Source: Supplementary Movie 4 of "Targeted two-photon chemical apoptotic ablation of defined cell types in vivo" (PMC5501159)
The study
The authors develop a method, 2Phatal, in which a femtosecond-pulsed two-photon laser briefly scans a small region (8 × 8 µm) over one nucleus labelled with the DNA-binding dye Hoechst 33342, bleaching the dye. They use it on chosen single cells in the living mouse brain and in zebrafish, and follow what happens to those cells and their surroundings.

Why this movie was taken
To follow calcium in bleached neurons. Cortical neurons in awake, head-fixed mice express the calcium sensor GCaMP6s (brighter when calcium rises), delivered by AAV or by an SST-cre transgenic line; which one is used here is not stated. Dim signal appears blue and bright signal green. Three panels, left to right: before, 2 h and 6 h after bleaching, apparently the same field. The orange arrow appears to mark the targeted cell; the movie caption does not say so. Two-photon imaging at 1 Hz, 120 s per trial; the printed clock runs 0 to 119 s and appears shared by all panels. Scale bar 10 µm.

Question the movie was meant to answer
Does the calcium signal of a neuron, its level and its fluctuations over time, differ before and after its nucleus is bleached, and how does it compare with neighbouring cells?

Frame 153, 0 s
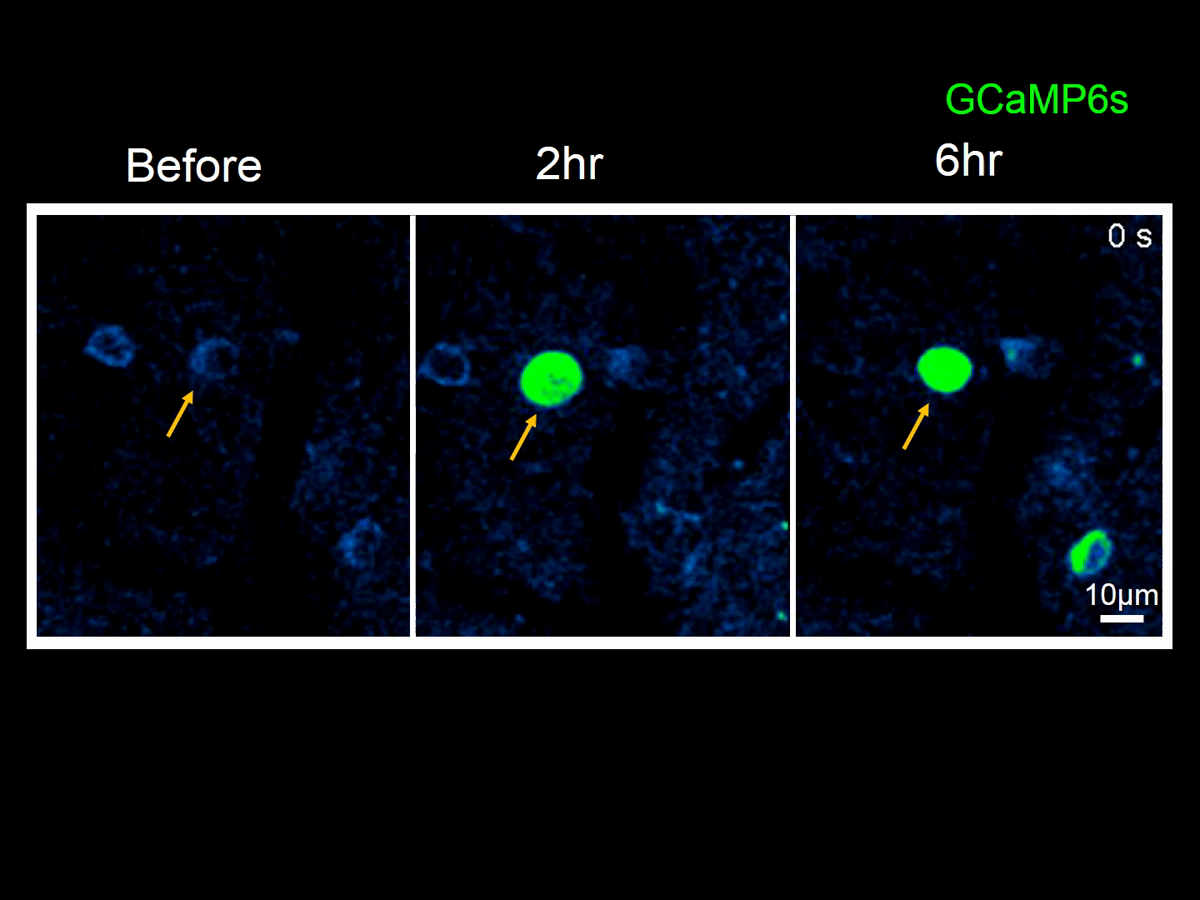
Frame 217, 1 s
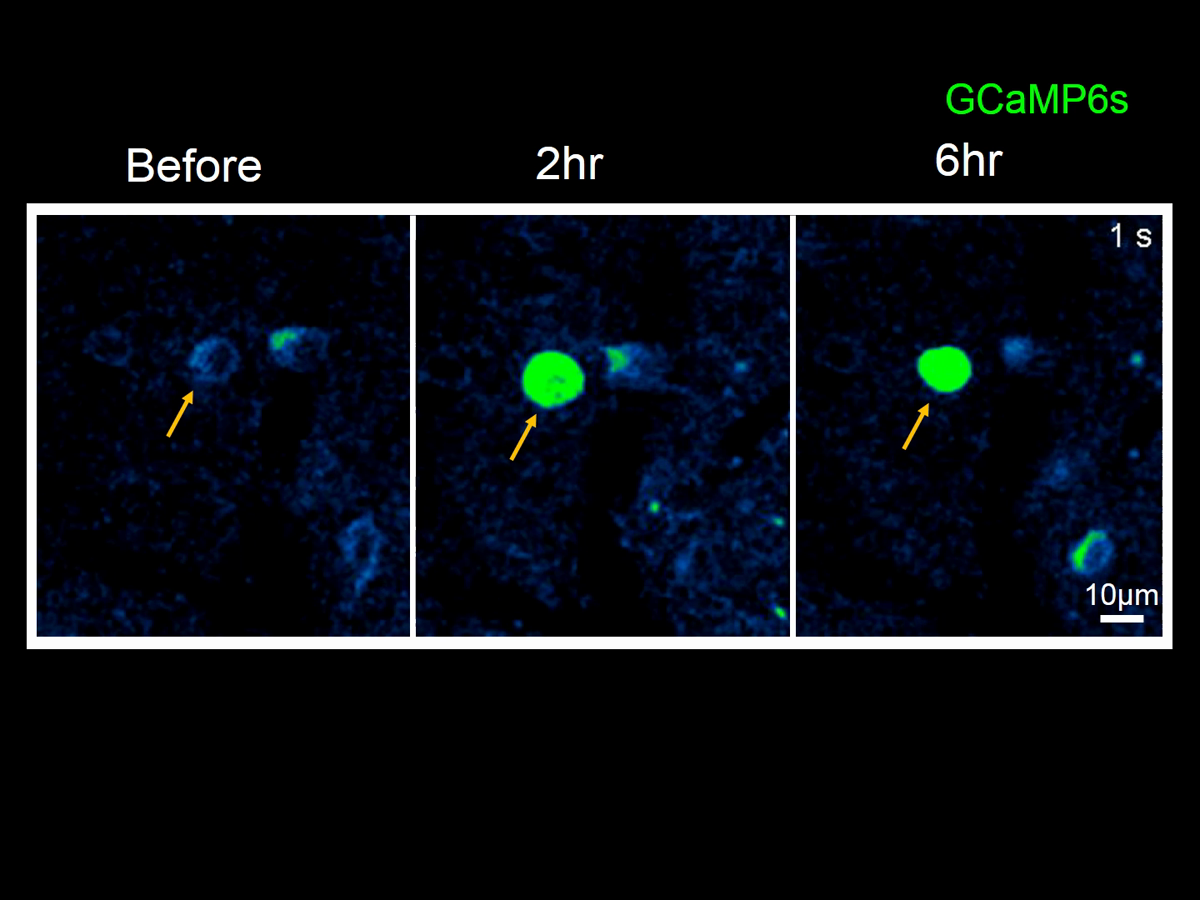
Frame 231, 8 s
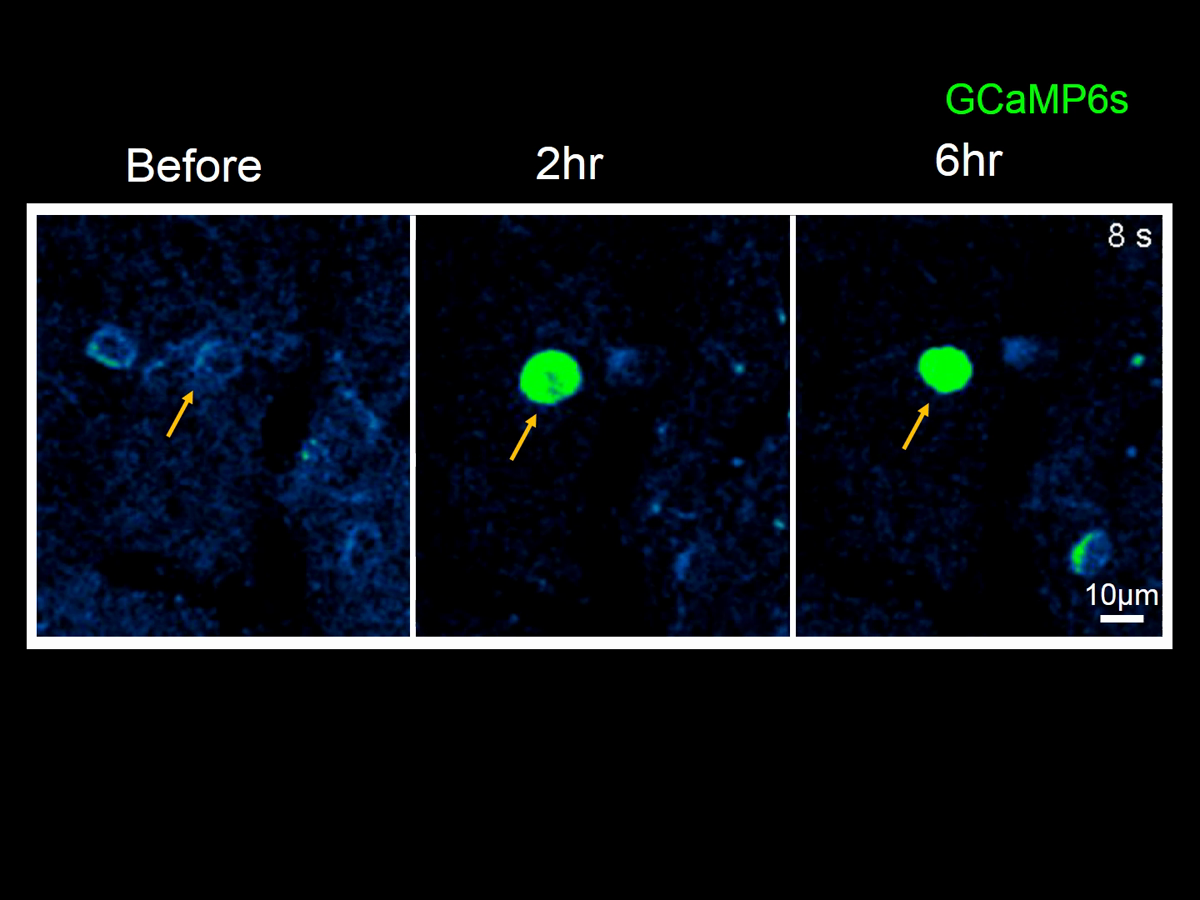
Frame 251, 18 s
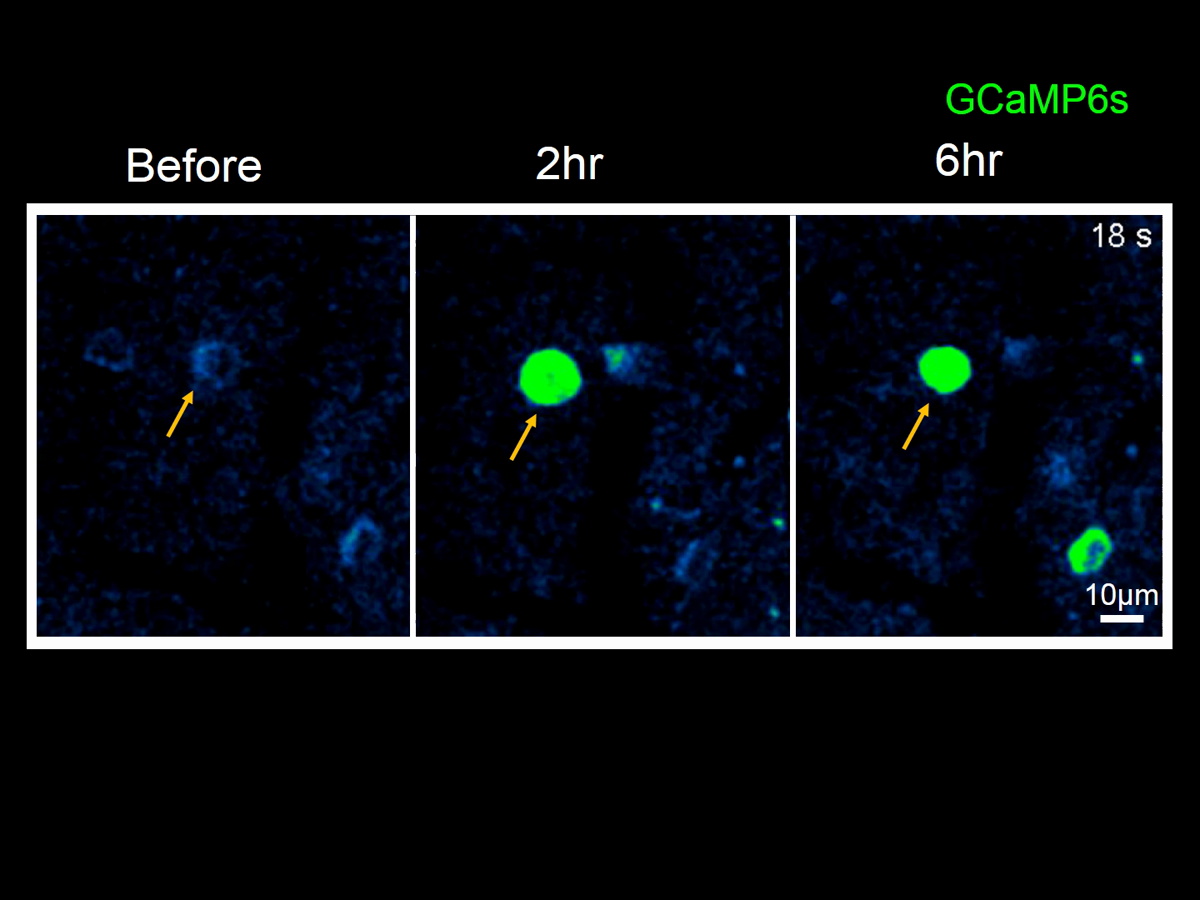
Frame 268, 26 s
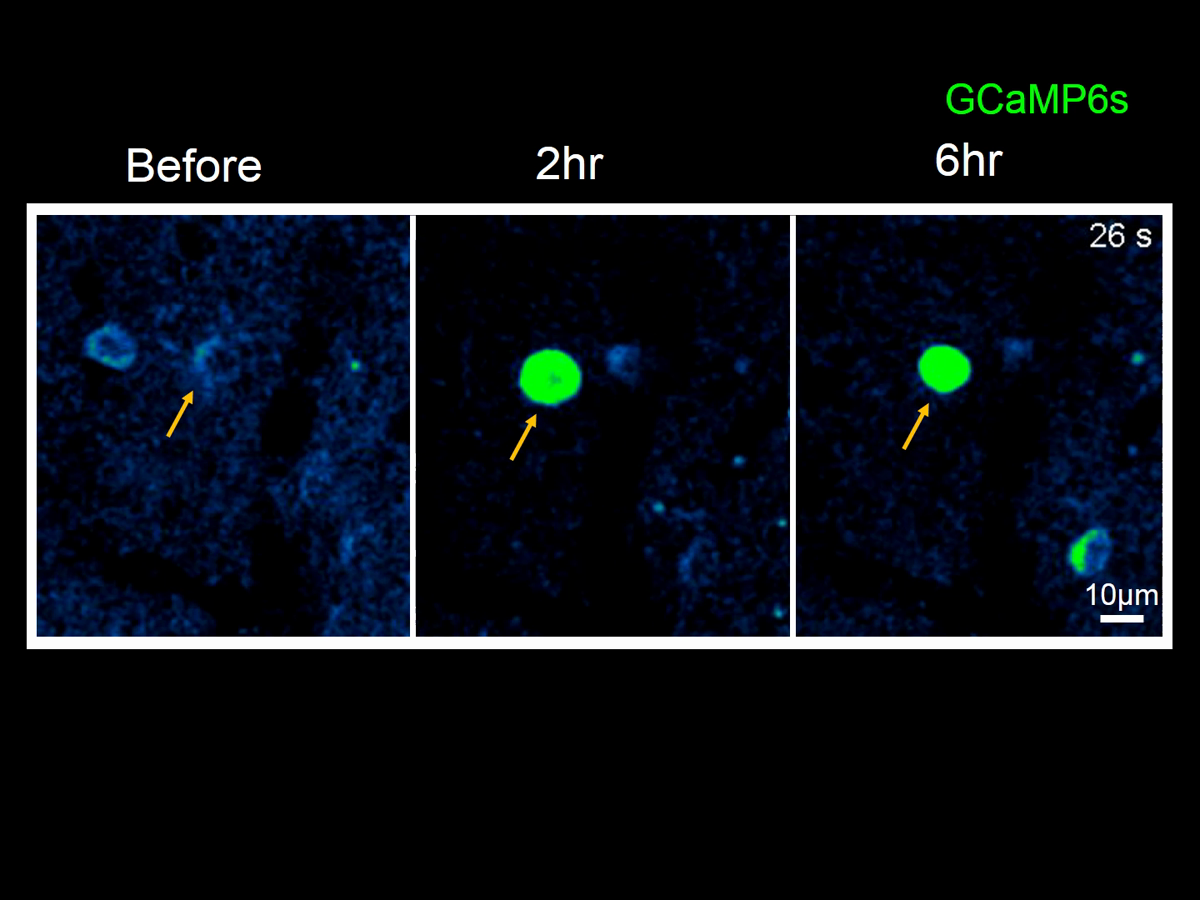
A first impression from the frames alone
The dark nucleus is no longer visible in the bleached neuron. Seen: even at its strongest pre-bleach rise (82-85 s), the target's nucleus stays darker than its cytoplasm, but after bleaching signal covers the whole soma. Known: GCaMP6s is normally excluded from the nucleus, and sensor filling the nucleus is a recognised sign of an unhealthy cell. Inference: damage aimed at the nucleus may have opened the envelope or impaired nuclear export, which could explain the uniform fill. Saturation and out-of-focus light are rivals: the across-vessel neuron fills briefly at 71 s before bleaching, then shows its nucleus again.

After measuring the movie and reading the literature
Calcium sensor fills nucleus of dying neuron
Hours after its nuclear dye is bleached, a doomed mouse neuron glows across most or all of its cell body including the nucleus, an effect the source paper already shows in another movie and figure and reads as a leaky nuclear envelope.

The test that would settle this, a separate nuclear-excluded protein imaged without clipping, is missing from the movies and from the paper. What follows is one targeted neuron here and one in Movie 5.

A healthy cortical neuron keeps most of its GCaMP6s outside the nucleus and looks like a ring. The first reader noticed that the bleached neuron lost this ring and suggested a leaking nuclear envelope.

Before bleaching, the target's nucleus was darker than its cytoplasm in 124 of 124 distinct images, with a ratio near 0.2 even at its brightest. At 6 h both compartments sit at the display ceiling in 124 of 124 images, so the ring is gone but any remaining difference is unreadable. At 2 h the claim is too strong: a central dim patch, about 226 against a clipped 254, persists in 124 of 124 images. An untreated neighbour also looks filled in 2, 0 and 10 of 124 images in the three panels and then shows its nucleus again. Display scale may differ between panels. The main movie alone therefore cannot show that sensor entered the nucleus.

Movie 5 is stronger. The treated cell's nucleus starts unclipped and rises from 140 to 252 across 115 images, while a mostly unclipped rim stays at 206-207; the untreated cell keeps a ratio of 0.24-0.43. Against a perfectly steady cytoplasm, one process brightened by 31%, and the soma shrank by 4%. Neither matches a nuclear rise of about 80%, but both leave room for rivals. Because calcium crosses the envelope of hippocampal neurons without measurable delay, a rise over minutes fits protein entry better than ion entry. That is inference, and pore damage, membrane rupture and lost export are not separated.

The source paper reports the effect and the reading. Its text describes the shift from cytoplasm to both compartments within minutes of overload, 'suggesting an alteration in permeability at the nuclear envelope'. Fig. 5d plots both compartments, Fig. 5c shows a filled cell from 2 to 6 h, and Supplementary Fig. 4e another. It does not count how many cells fill. In Fig. 5a calcium overload appears in 0 of 3 targets at 1 h, 2 at 2 h and 3 at 3 h, which argues for a late step in dying rather than immediate laser damage. Later slice work describes similar 'GCaMP-filled' neurons and links them to calpain.

Verdict: real at 6 h within the limits of clipping, incomplete at 2 h, reading plausible and partly supported, and already in the source paper. The residual patch is the only undescribed detail, in one cell, too weakly measured to build on.

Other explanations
1. Clipping plus out-of-focus cytoplasmic light. For: untreated neighbour looks filled at peaks (2/124, 0/124, 10/124 images in the three panels); 6 h target clipped in 124/124. Against: Movie 5 nucleus rises below the ceiling while the mostly unclipped rim is flat; target before bleaching keeps a dark nucleus when its cytoplasm is clipped. Sole cause about 10%; it surely exaggerates the main movie.
2. More calcium acting on sensor already in the nucleus, no protein entry. For: nuclear signal follows cytoplasmic signal in the normal cell (Fig. 5d); process brightening in Movie 5 (+31%). Against: calcium equilibrates fast but the fill takes minutes; N/C about 0.2 at peaks before bleaching in the main target. About 12%.
3. Rounding, shrinkage or nuclear collapse bringing cytoplasm into the focal plane. For: soma smaller at 6 h than 2 h; Movie 5 soma -4% in area; pyknosis in Fig. 5c. Against: 4% is small beside a nuclear rise of about 80%. About 5% as main cause; likely contributor at 6 h.
4. Immediate opening of the envelope by the laser. Against: delay of about 2 h (paper text). About 3%.

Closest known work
Nearest: PMC5501159 (source, opened): same effect, preparation and reading. Nothing in the finding is left as new; only the residual 2 h patch is undescribed.
PMC11232372 (opened): neonatal brain slices; calcium-loaded 'GCaMP-filled' neurons, fewer after calpain inhibition; cites Bano 2010 and Suryavanshi 2024 for raised nuclear permeability. Same kind of event; trauma in slices rather than 2Phatal in vivo.
PMC7184752 (opened): review of caspase-dependent and independent nuclear envelope leak in apoptosis; mechanism context only.
PMC9699699 (opened): nucleus-filled GCaMP after weeks of expression (N/C > 0.8); different cause and time scale.
PMC1950097 (opened): calcium freely crosses the nuclear envelope of hippocampal neurons.
PMC11466074, PMC3515537, PMC6596668: tried, not in the open collection.

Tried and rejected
Automatic core/rim segmentation of the pre-bleach soma gave meaningless ratios because the threshold broke the ring; replaced by fixed circles placed on mean images, which recover the dark nucleus in the before panel and in the neighbour (positive control). My first draft called the Movie 5 cytoplasm flat from a clipped circle and the outline unchanged without measuring it; both were then measured: rim flat, process +31%, area -4%. Frame repetition: 304 frames hold about 124 distinct images, close to 120 expected at 1 Hz. Movie 5 frame 645 is blank and ignored. Literature searches found nothing closer than the source paper.

